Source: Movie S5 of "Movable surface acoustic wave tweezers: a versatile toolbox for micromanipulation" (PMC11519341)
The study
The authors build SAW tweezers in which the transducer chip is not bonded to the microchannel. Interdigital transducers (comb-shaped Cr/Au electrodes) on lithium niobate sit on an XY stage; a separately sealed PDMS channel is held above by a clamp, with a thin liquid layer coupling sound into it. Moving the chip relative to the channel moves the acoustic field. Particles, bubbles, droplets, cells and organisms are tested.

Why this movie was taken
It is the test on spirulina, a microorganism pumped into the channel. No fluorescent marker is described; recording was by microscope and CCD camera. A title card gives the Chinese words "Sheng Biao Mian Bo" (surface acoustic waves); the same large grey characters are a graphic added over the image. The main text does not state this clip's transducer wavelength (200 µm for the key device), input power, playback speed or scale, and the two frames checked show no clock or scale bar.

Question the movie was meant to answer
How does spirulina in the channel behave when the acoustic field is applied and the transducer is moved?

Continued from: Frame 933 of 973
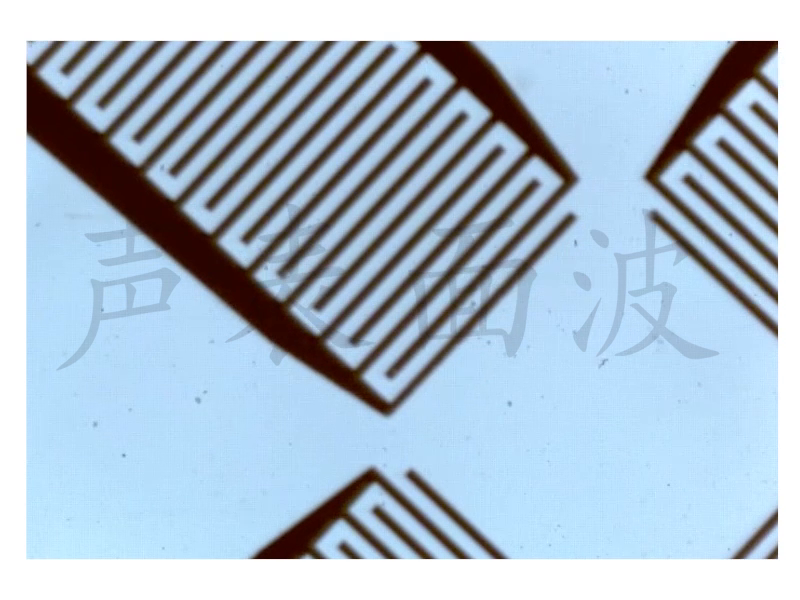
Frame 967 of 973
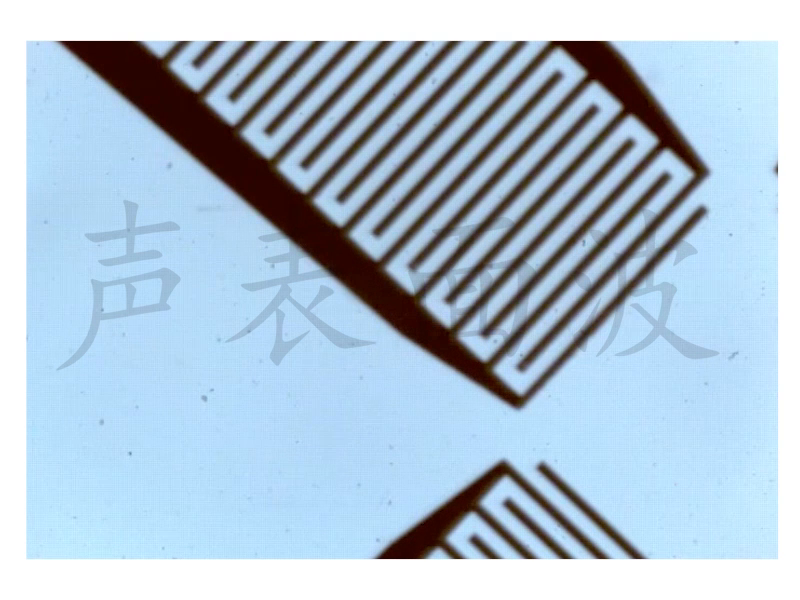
The spirulina remains trapped to the last stroke, completing the fourth character. With an almost unchanged offset from the electrodes, the small dark body is lifted up and right to the root of the right-falling tail. It is then carried down and right along it, and nearly level past its tip, where chip and organism come almost to rest together.

Free specks end shifted right by about a twentieth of the chip's travel, uniformly across the field. That suits weak mechanical tugging of the channel, but not transport by the medium. A speck beside the fourth character stays nearly in place as the upper transducer slides over it.

Throughout the clip one organism can be followed, and passive carriage in a moving acoustic trap fits far better than gliding. Its early slip to a new site and its turning against the electrodes exclude dirt fixed to the chip. The filament keeps its length and its zigzag form to the end, so handling did not visibly break it. No growth or viability sign is readable: movability is supported, but harmlessness is untested.

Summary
Spirulina is a filamentous cyanobacterium that glides only slowly on surfaces, so it behaves here as passive cargo. Sound from the transducers probably creates a lattice of local force minima. When the chip moves, the minima move with it, and the organism is pulled through nearly still medium against viscous drag. The clip has no clock, so frame numbers stand for time.

After the title card (frame 1), one short dark filament is followed through all four characters: the first (frames 61-245), the second (about 281-543), the third (543-749) and the fourth (749-967). It keeps nearly the same offset from the electrodes, apart from one slip. At frames 253-263 an abrupt chip jump of about six electrode finger spacings leaves it behind; it turns about half a turn and is caught again at a site 1.2 to 1.5 finger spacings from the old one. Its direction wanders during the first character. Later it lies mostly along the fingers of one transducer pair. Free specks shift together by a few percent of the chip's travel, probably because the channel is tugged slightly.

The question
The spirulina is held by the acoustic field and follows the moved transducer, including reversals, along four characters. The movie answers this largely. Frames 331-401 and 665 show the body travelling with the chip while specks stay close to their places, so neither bulk flow nor gliding fits. Its slip at frames 253-263 and its turning against the electrodes exclude dirt fixed to the chip, and its continuous track shows that it is one organism.

There is no sound-off control, so the acoustic origin of the hold is inferred. Abrupt jumps (frames 255, 261, 401) may be cuts or speeded playback, so holding strength cannot be judged. Survival and harmlessness are untested.

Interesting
First, the organism slips and is recaptured (frames 253-263). The distance between its old and new sites is close to the 1.4 finger spacings expected between diagonal neighbours in a square lattice of sites one finger spacing apart. Confidence is high for the slip, moderate for the lattice explanation. Stepping the chip at known speeds would give the speed at which drag beats the trap.

Second, the filament aligns with the electrode fingers after recapture, and tilts briefly during many fast upward moves (frames 351, 545, 877). In other work SAW torque aligns elongated particles along the wave's direction of travel (PMC10784511). Here the filament lies across one pair's beam and along the other's, so which pair dominates is unknown. Confidence is high for the alignment, low for its cause. Driving one pair at a time would test it.

Third, the body is a short zigzag (frames 111, 253, 369), consistent with a helical trichome of a few turns, and its length does not visibly change. It could be a naturally short filament or a piece broken by pumping. Confidence is good for the zigzag, low for its origin; higher magnification before and after pumping would help.

Fourth, nearby specks stay behind while the cargo moves (frames 401, 665, 749). Size, stiffness or gas vesicles could make trapping selective; gas vesicles reverse the sign of the acoustic force in other cells (PMC9946353). The specks may also be stuck or outside the channel. Comparing vesicle-rich and collapsed-vesicle filaments with beads of known size, with sound on and off, would test it.

